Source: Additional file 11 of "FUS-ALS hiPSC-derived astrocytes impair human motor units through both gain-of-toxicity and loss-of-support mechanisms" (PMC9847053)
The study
The authors grow motor neurons and astrocytes, made from induced pluripotent stem cells of ALS patients with FUS mutations or from gene-corrected controls, with human muscle cells in microfluidic devices, and test how astrocytes affect motor neurons and neuromuscular junctions.

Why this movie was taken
It is the condition with gene-corrected control motor neurons (P525P) and no astrocytes. Motor neurons sit in one compartment; myotubes from a healthy donor's primary myoblasts sit in the other, with microgrooves between them for neurites. Myotubes are loaded with the calcium dye Fluo-4 (green, brighter when calcium rises) and filmed on a confocal microscope with a 10x objective, on day 28 of the coculture timeline by the methods. In this assay 50 mM potassium chloride is added to the motor neuron compartment; the moment of addition is not marked in the frames seen. Single panel, 51 frames; frame interval and scale are not given.

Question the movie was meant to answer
Does calcium in the myotubes change when the motor neuron compartment is stimulated, and if so in which cells and when?

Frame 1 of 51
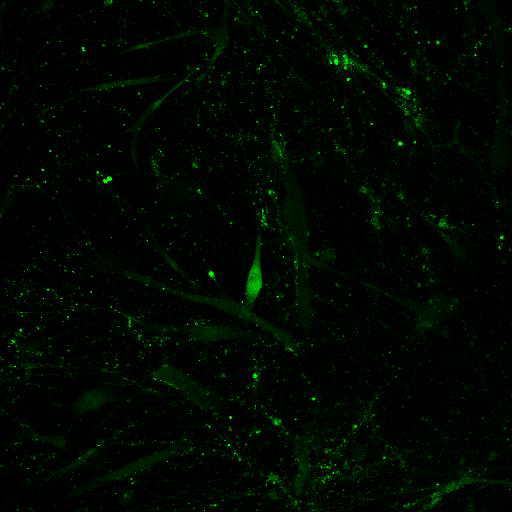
Human myotubes at rest fill this compartment, elongated muscle cells fused from donor myoblasts, waiting for input from control motor neurons whose cell bodies lie in the other chamber and whose axons can reach them through the microgrooves. Normally, an impulse arriving at an axon terminal opens calcium channels there and releases acetylcholine. Acetylcholine receptors then depolarize the muscle membrane, its voltage sensors open ryanodine receptors, and the sarcoplasmic reticulum releases calcium, which SERCA pumps later take back up. Adding potassium to the motor neuron chamber should depolarize the neurons, so a rise in myotube Fluo-4 would indicate transmission across neuromuscular junctions, provided the potassium stays out of the muscle side.

Most myotubes now hold low cytosolic calcium: long, tapering cells show only faint, even Fluo-4, with no sign of a calcium wave along them. One short spindle-shaped cell near the centre is much brighter, so it either has raised calcium or took up more dye; its shape suggests an unfused myoblast or small myotube. The bright specks between and along the cells are probably dye trapped in vesicles or debris, with some strung along fine processes that may be neurites. Fluo-4 does not label junctions, so which myotubes are innervated cannot be read from this frame.

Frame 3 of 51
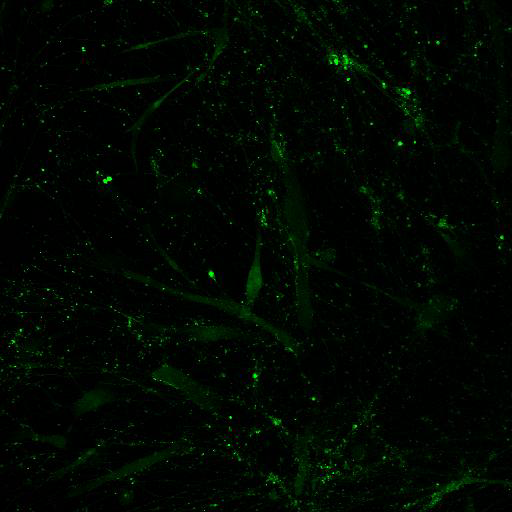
The spindle-shaped cell is clearing its calcium: Fluo-4 stays high through frame 2, then drops along the whole cell body and its thin process by frame 3, leaving it only somewhat brighter than the neighbouring myotubes. This settles the earlier doubt, because extra dye alone would not fade within one frame interval, so most of the brightness was raised calcium and the movie opened partway through a transient. SERCA pumps are probably returning the calcium to the reticulum, with help from exporters in the plasma membrane. Bleaching or a focus shift is unlikely, since nearby cells and specks keep their signal.

The long myotube touching its lower end stays dim and even, so the calcium signal is not visibly passed on to it. With the rise unseen and the potassium addition unmarked, this could be spontaneous activity, common in cultured muscle cells, or a response to motor neuron input. The other myotubes remain at rest.

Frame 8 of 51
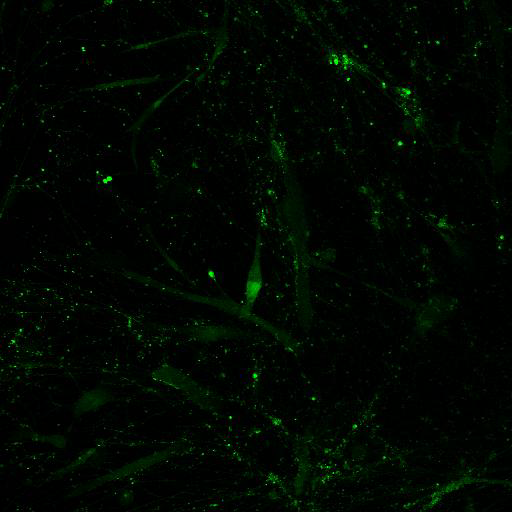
The spindle-shaped cell is firing repeated calcium transients. Its Fluo-4 jumps back up in frame 4, stays high through frame 6, falls to near its neighbours' level in frame 7 and is rising again in frame 8. Each change takes about a frame or less, so faster spikes could be missed. Its store is evidently refilling enough for calcium to be released again, probably through ryanodine or IP3 receptors, perhaps triggered by repeated membrane depolarization.

In frame 8 only its lower half is bright, with a sharp, nearly straight edge across the body. This could be a wave starting at that end, but line-by-line confocal scanning would give the same edge if calcium rose throughout the cell mid-scan.

The touching myotube and the others stay dim, so there is no field-wide response to neuronal stimulation. Spontaneous pacing within this cell seems likeliest, though input from one active axon remains possible.

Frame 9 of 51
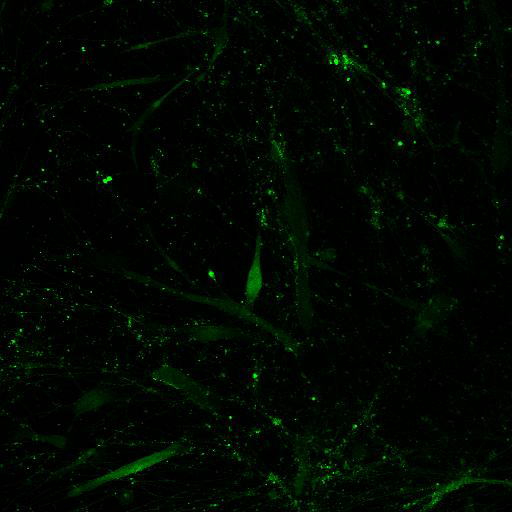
A second muscle cell has now raised its calcium, just as the first axons begin to respond: the long, straight myotube at the lower left, dim in frame 8, shows about three times its resting Fluo-4 along its whole visible length in frame 9. Such a fast, end-to-end rise fits an action potential sweeping along the membrane and triggering release from the reticulum all along the cell, more than a slow calcium wave, though a wave crossing between frames cannot be excluded. In the same lowest part of the field, fine processes and a thick thread bundle, probably axons, brighten slightly, the bundle by about a quarter, while processes higher up stay at rest. The myotube therefore rises with the earliest axonal calcium, which makes motor neuron input plausible, although potassium reaching the muscle directly or a coincident spontaneous spike would look the same.

The spindle-shaped cell is now evenly and moderately bright. Its upper half has risen, while its lower half has dropped from the frame 8 peak, so the whole cell has joined the transient and clearance has probably begun. This fits a mid-scan rise but does not rule out a wave.

Myotubes lying between the two active cells stay dim, so there is no visible spread from one to the other.

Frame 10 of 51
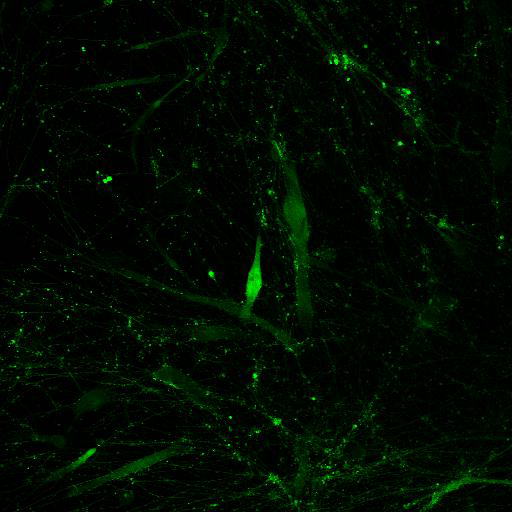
Axons and muscle cells are now clearly active together, extending the faint axonal brightening that began low in the field in frame 9. Fine beaded processes, probably motor axons that also took up Fluo-4, brighten across the field, strongly among the lower myotubes and progressively less toward the top. Potassium depolarizing the neurons would open voltage-gated calcium channels along axons and at their terminals, and so drive acetylcholine release. A small focus shift could also reveal thin processes, but the cells do not move and many bright specks stay similar.

The broad myotube beside the spindle-shaped cell raises its calcium to more than three times rest in its swollen middle, and a short cell at the lower left brightens about threefold, most toward one tip. The long myotube beside that cell has already lost about 40% of its rise. The spindle-shaped cell climbs about a third above its earlier peaks, so any clearance in frame 9 was brief. It was already cycling, so the timing could be chance, but a stimulus adding to its own activity is equally possible.

Many myotubes remain dim, so recruitment is selective, perhaps reflecting which cells are innervated or excitable. Without a marked addition, coincident spontaneous firing remains possible.

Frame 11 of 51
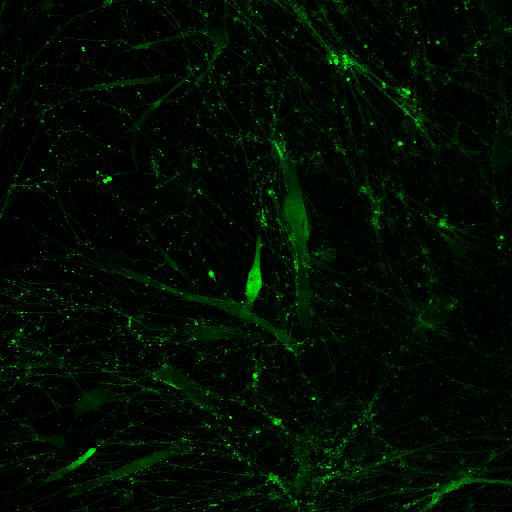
The axon network is now raising calcium throughout the field, as expected if potassium is holding many motor neurons depolarized. Fine processes in the upper half, barely visible in frame 10, now show Fluo-4 as continuous threads: within the bundle at the upper right, fanning out from its bright cluster, and alongside the broad myotube. The lower axons, bright a frame earlier, gain only a little more. The axons probably responded nearly together, within about one frame. Their signal grows smoothly from line to line down frame 10 and carries on at the top of frame 11, the order a top-to-bottom scan gives when a field-wide rise is under way; potassium reaching upper axons later is less likely. Myotube outlines and bright clusters change little, which makes a focus shift less likely.

Most myotubes do not follow. The short lower-left cell rises further, to more than four times rest, and the broad myotube and the spindle-shaped cell hold their raised calcium, while the long lower-left myotube clears further. The myotube touching the spindle-shaped cell gains a little, but bright threads run along it and probably account for much of that. Axon activation therefore outpaces muscle recruitment, probably because many of these contacts are not functional junctions or their myotubes respond weakly. Axons running beside the broad myotube make synaptic drive plausible there, but proximity does not prove a synapse.

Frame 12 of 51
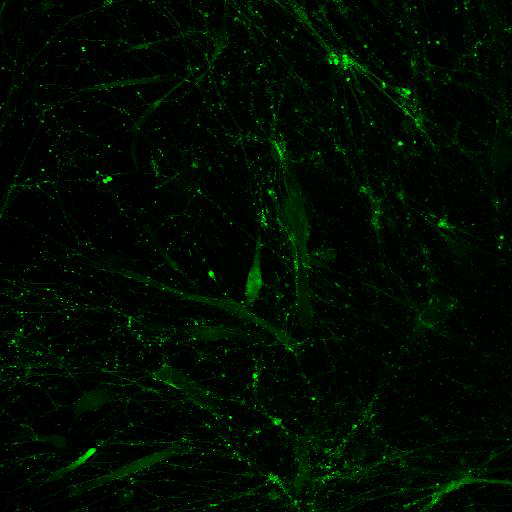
The muscle cells are clearing calcium while the axons stay loaded. The broad myotube's swollen middle falls back close to the level of its dim neighbours, and the spindle-shaped cell loses much of its Fluo-4 but stays above rest. The short lower-left cell still holds raised calcium, mainly toward its tip. SERCA pumps are probably outpacing release in the first two.

The threads running beside the broad myotube remain visible as its calcium drops, as do most axons elsewhere. Sustained axonal calcium is therefore not matched by sustained muscle calcium. If the axons did drive this myotube, held depolarization could have inactivated their sodium channels and stopped repeated firing, or its acetylcholine receptors could have desensitized. Equally, its transient may have been spontaneous and merely coincided with axon activation. The spindle-shaped cell's decline fits the cycling it showed before the axons brightened, so it is weak evidence for transmission. No further myotube is clearly recruited.

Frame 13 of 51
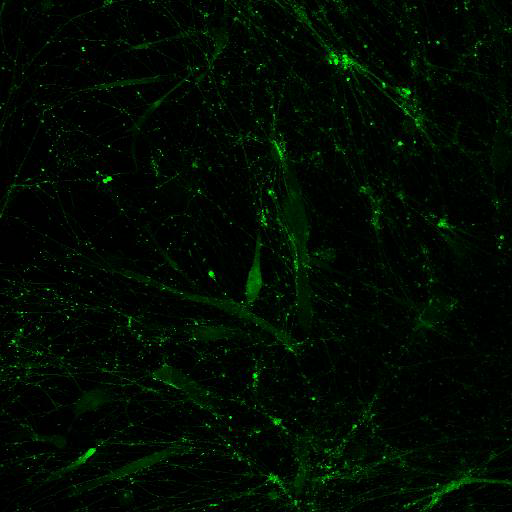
The axons are now just starting to clear calcium: fine threads among the lower and left-hand myotubes lose a little Fluo-4 and some look more beaded, while the bright clusters and resting myotube outlines hold steady, which argues against bleaching or a focus shift. The fall is small, under a tenth of the rise, so axonal calcium is still close to its peak across the field, including the threads beside the broad myotube. Axonal calcium channels have probably begun to inactivate while pumps, exchangers and mitochondria remove calcium. A burst of firing that is ending, or potassium being diluted, would look similar.

The muscle cells keep relaxing. The short lower-left cell loses about a fifth of its rise but remains brightest at its tip, and the spindle-shaped cell eases down a little, with no new peak. No further myotube joins even though the axons remain loaded, so axonal calcium on its own is not enough to recruit most of this muscle.

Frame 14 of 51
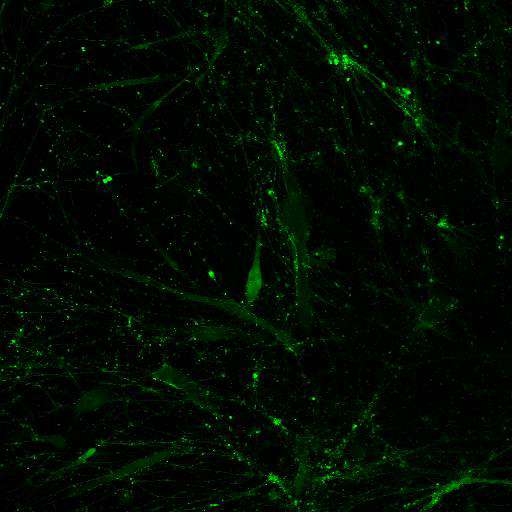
The short lower-left cell is now clearing the calcium it has held since frame 10: Fluo-4 at its tip drops clearly in one step, though the tip still outshines the rest of the cell. Release has probably stopped, or fallen below what SERCA and the plasma membrane exporters remove. Its slower decay than the broad myotube's could mean a weaker pump system, as in an immature muscle cell, or release that lasted longer. The lasting brightness at the tip may partly reflect a thicker cell end, so it does not prove a local release site.

The spindle-shaped cell stays at its intermediate level, without another peak, so its earlier rapid cycling has paused. Axonal calcium keeps falling, a little faster than in the previous step, but about four fifths of the rise remains and many threads are still visible in the lower left and beside the broad myotube. This is a slow, field-wide decline, as expected if removal only gradually outpaces calcium entry, and it still recruits no new myotube.

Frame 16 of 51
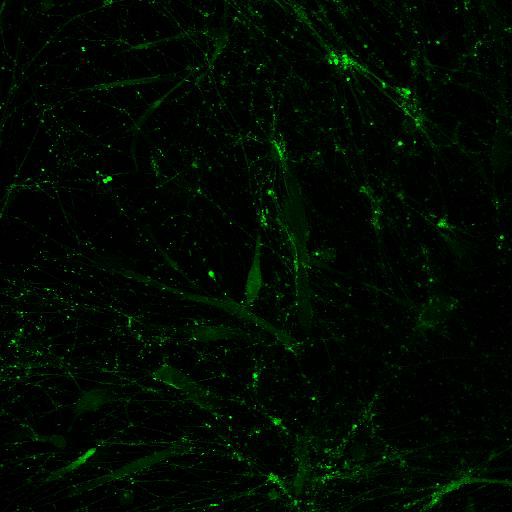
The spindle-shaped cell and the short lower-left cell are each firing new calcium transients, out of step with each other. The spindle-shaped cell jumps in frame 15, most strongly in its lower body, and by frame 16 has dropped below its frame 14 level, so release and clearance together take about two frames. Its pause was therefore only brief.

The short cell rises again as the other falls: by frame 16 Fluo-4 is brighter at its tip and extends farther down the cell. This corrects the frame 14 suggestion that its release had ended; that dip was only a lull, so its slow decay need not mean weak pumping.

With axonal threads flickering or fading slightly and showing no new surge, these offset transients fit cell-autonomous pacing, probably store release and SERCA refilling, better than one shared neuronal volley. Separate axons could still drive each cell. The long myotube touching the spindle-shaped cell and the broad myotube beside it stay dim.

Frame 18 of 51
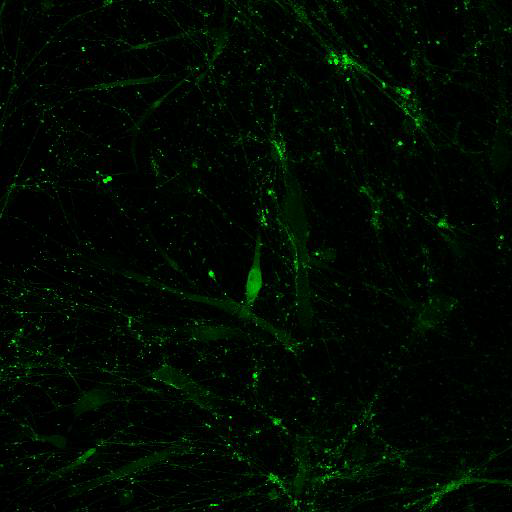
The two active muscle cells trade places again. The spindle-shaped cell starts another transient: its Fluo-4 rises slightly in frame 17 and strongly in frame 18, filling the body and reaching into the base of its thin process. This rise is more gradual than the one-frame jumps seen before, so a small release may have come first and been amplified as calcium opened further channels on the store. Two transients merging between frames would look the same. Only about three frames after its last peak, its store can evidently release a large amount again.

The short lower-left cell clears most of its frame 16 rise by frame 17 and changes little afterward, so its removal can be fast.

The axons show no new surge, and some left-hand threads fade further. The spindle-shaped cell's renewed activity therefore still fits intrinsic cycling better than a shared neuronal volley, though a single active axon cannot be excluded. The touching and neighbouring myotubes stay at rest.

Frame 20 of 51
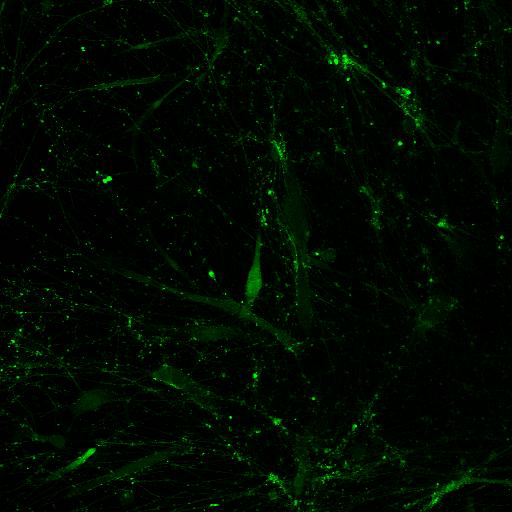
The two active muscle cells are cycling out of step again. The spindle-shaped cell tops out in frame 19, when Fluo-4 fills its body and the base of its process, and then falls partway by frame 20. That makes a climb of about three frames, favouring a release that built up over time, with SERCA and calcium exporters now overtaking it. Its faint cross-banding in frame 20 follows the scan direction, so it is not good evidence of sarcomeres.

The short lower-left cell starts another transient in frame 19 and is brighter still in frame 20, with the rise running from its tip well down the body. Most of the cell therefore takes part, which weakens the idea of a purely local release at the tip.

The axons show no matching surge, and the touching, broad and other myotubes stay at rest. Independent store cycling remains likeliest, though separate active axons could drive each cell.

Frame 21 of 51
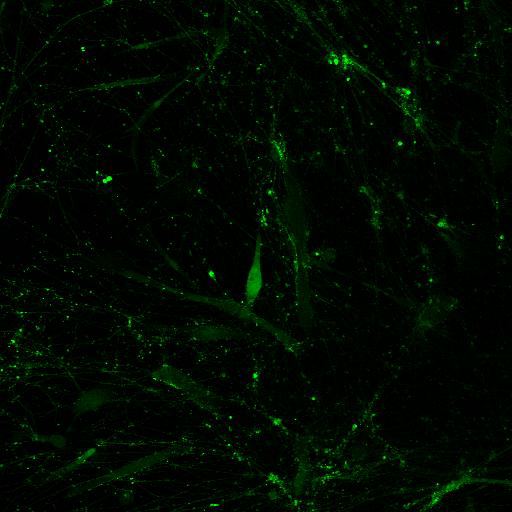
The short lower-left cell is clearing its latest transient quickly: Fluo-4 falls in one step along its body and tip, leaving only the tip clearly above the neighbouring myotubes. Release had therefore ended or nearly so after frame 20, and SERCA, probably helped by plasma membrane exporters, removed most of the calcium within about one frame. The rise took longer, about two frames, so in this cycle clearance kept pace with release.

The spindle-shaped cell interrupts its decline with a small rebound: its body is about a seventh brighter than in frame 20 and more even, a larger change than the flicker of resting myotubes. A small new release probably put calcium supply briefly ahead of removal, though a larger spike caught on its way up or down would look the same.

The two cells again move independently, while the axons show no surge and the touching, broad and other myotubes stay at rest. This adds to the case for separate pacing in each cell, without excluding separate axonal inputs.

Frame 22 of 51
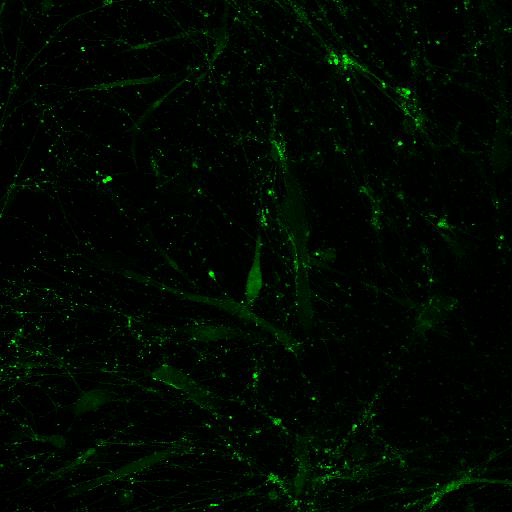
The spindle-shaped cell has resumed clearing its calcium: Fluo-4 falls evenly through the body and the base of its process, though the cell still outshines every resting myotube. The small rebound of frame 21 was therefore brief, probably a small extra release that delayed SERCA and the membrane exporters from getting ahead. An even fall suggests removal all along the cell rather than a retreating wave, although one frame step is too coarse to exclude one.

The short lower-left cell dims further, mostly at its tip, so the bulk of its clearance happened in the previous step and only a slower tail remains. Both cells are now falling together, but they peaked at different times, so this overlap does not imply a shared signal.

The axons show no new surge, and the touching, broad and other myotubes stay at rest, so muscle activity in this field is at a low point.

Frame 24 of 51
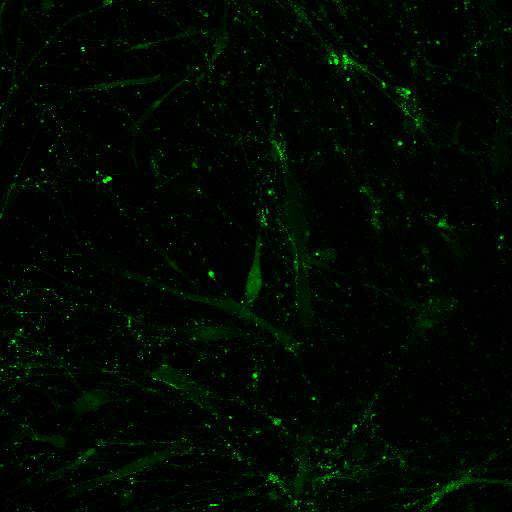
The short lower-left cell has fired another brief transient: Fluo-4 rises at its tip and into the upper body in frame 23, then falls nearly to its frame 22 level by frame 24. Release and clearance thus take about two frames, with the tip still leading. After peaks near frames 16 and 20, this one keeps a spacing of three to four frames, which fits a store that refills and releases again on its own cycle. The peak is also clearly lower than those two, so each cycle is now releasing less.

The spindle-shaped cell pauses its decline with a slight brightening in frame 23, mainly in the lower body, and eases back by frame 24. That is too small to count as a full transient, though a weak release from a partly refilled store is possible. Its timing matches the short cell's peak, but one faint coincidence is poor evidence of shared input.

Axonal calcium keeps draining steadily, and only about a quarter of its rise is left. The short cell's weaker firing alongside this would fit fading synaptic drive as well as a tiring store. The touching, broad and other myotubes stay at rest, so muscle activity remains confined to the same two cells.

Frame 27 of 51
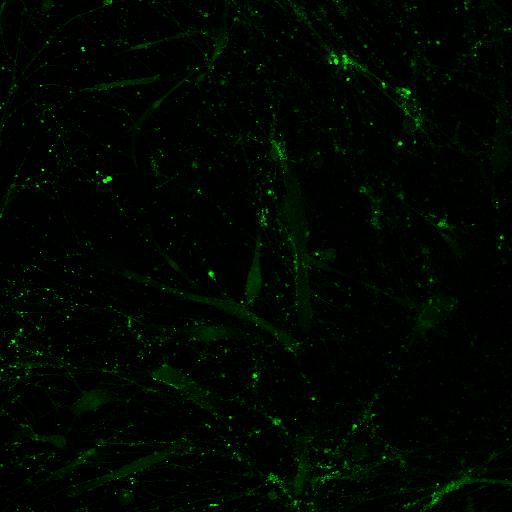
The spindle-shaped cell finally clears most of its remaining calcium: Fluo-4 holds at the intermediate level through frame 26, with at most a slight brightening in frame 25, then drops in a single step along the body and process to only a little above the resting myotubes. A fall this fast after several nearly level frames suggests the plateau was not caused by weak pumping. More likely, continued store leak, small releases or calcium entry balanced removal, until that supply stopped and SERCA and the membrane exporters got ahead. Steady Fluo-4 in adjacent cells argues against bleaching or a focus shift.

The axons have almost finished clearing too: only about a tenth of their rise remains, and threads that were continuous are back to faint beads much as before frame 9. Their calcium therefore stayed raised for well over ten frames, with about half gone by frame 20. That is far longer than one impulse would give, so it fits held depolarization or prolonged firing that slowly ends.

The short lower-left cell stays near its low level, with no clear transient when its earlier three-to-four-frame spacing would predict one, so its firing has stopped as the axons return to rest. That coincidence favours neuronal drive but could also be a store running down. With no other myotube recruited, muscle activity is at its lowest point since the axons brightened.

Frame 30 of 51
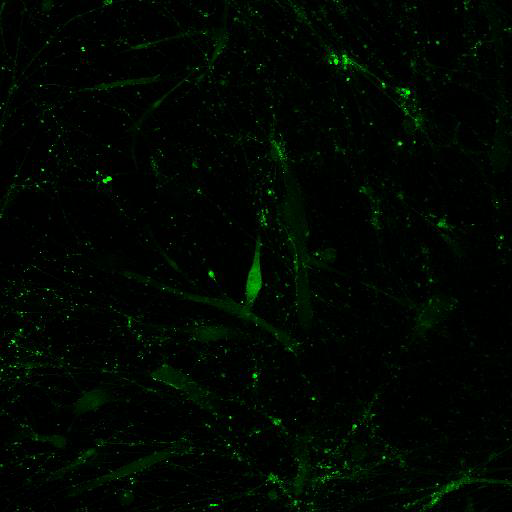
The spindle-shaped cell is releasing calcium again, building up over three frames instead of jumping: Fluo-4 rises slightly in frame 28, clearly in frame 29 and further in frame 30, along the whole body and into the base of its process. The climb resembles the one that peaked in frame 19 and again suggests that a small early release, or slow calcium entry, is amplified as calcium opens more channels on the store. The body brightens as a whole, with no front visible at this frame rate. Only one frame after its low point the rise had already begun, so the deep clearance in frame 27 was a trough between cycles and the cell had not gone quiet.

The short lower-left cell stays near its low level, so the loose coincidence in frame 23 is not repeated. With axons showing only flicker or slight fading, and the touching and broad myotubes still at rest, this renewed release has no visible shared neuronal trigger and still fits intrinsic cycling best.

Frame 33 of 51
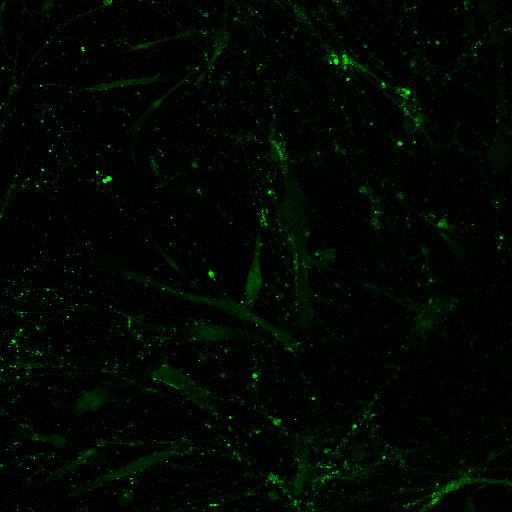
The spindle-shaped cell has switched back to fast calcium cycling: Fluo-4 drops along the whole body in frame 31, rebounds in frame 32 to near its frame 30 level, and falls again by frame 33 to only modestly above the resting myotubes. Its store can therefore support another large release within about one frame, and SERCA and the membrane exporters can remove most of that calcium just as quickly. Repeated membrane depolarizations could drive such rapid cycling, though store release through ryanodine or IP3 receptors alone remains possible.

Because spikes this short can be missed or caught at different phases, the three-frame climb into frame 30 may have been several undersampled transients, so my reading of it as slow amplification was too firm.

The short lower-left cell and the touching and broad myotubes stay near rest. Axonal threads only flicker or fade slightly, so the spindle-shaped cell's activity still has no visible shared neuronal trigger.

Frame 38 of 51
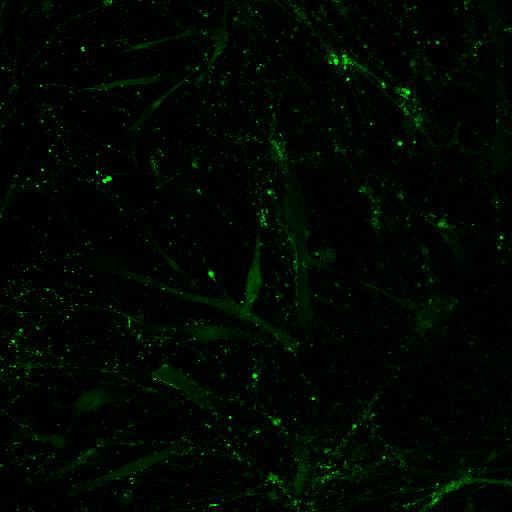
The spindle-shaped cell's cycling is weakening into a low, steady calcium level. It fires one more brief transient, with Fluo-4 rising along the body and the base of the process in frame 34 and falling by frame 35 to slightly below its frame 33 level. This peak looks smaller than many earlier ones, though sparse sampling may have missed its true top. From frame 36 through frame 38 the cell sits only modestly above the resting myotubes, with changes too slight to call transients. After such closely spaced releases its store may be only partly refilled, or its release channels may be slow to recover; a weaker trigger, such as less membrane depolarization, would look the same.

The short lower-left cell and the touching and broad myotubes stay near rest, and the axons show no new surge. If the neurons are still exposed to potassium, it is no longer producing visible muscle recruitment here. A three-frame lull may still be only a pause, since this cell has restarted after longer ones.

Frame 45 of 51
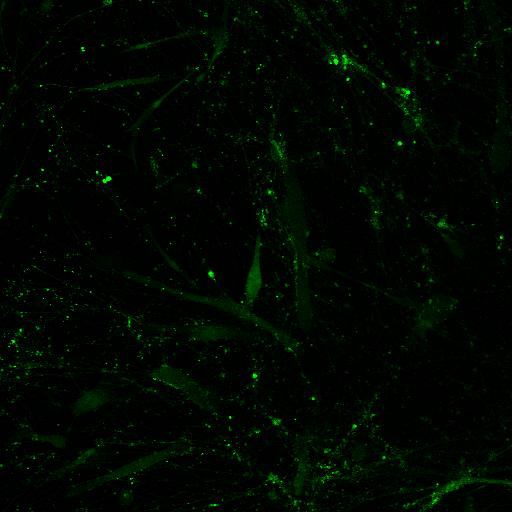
The spindle-shaped cell comes out of its lull with a slow, weak calcium rise rather than a return to strong spiking. Its Fluo-4 hardly changes through frame 40, brightens modestly along the body by frame 41, is highest around frame 43, then eases back by frame 45 to slightly above its frame 38 level. The low, broad shape suggests that leak, calcium entry or small releases briefly outpaced SERCA and the membrane exporters, without the large, near-synchronous release of earlier transients. A partly refilled store or a weaker trigger could explain that, and a brief spike between frames could have been missed. The steady level at frame 38 was therefore a pause.

The short lower-left cell and the touching and broad myotubes stay near rest, while axonal threads show no surge and at most slight further fading. This late activity is again confined to one cell, which favours intrinsic cycling over renewed neuronal drive.

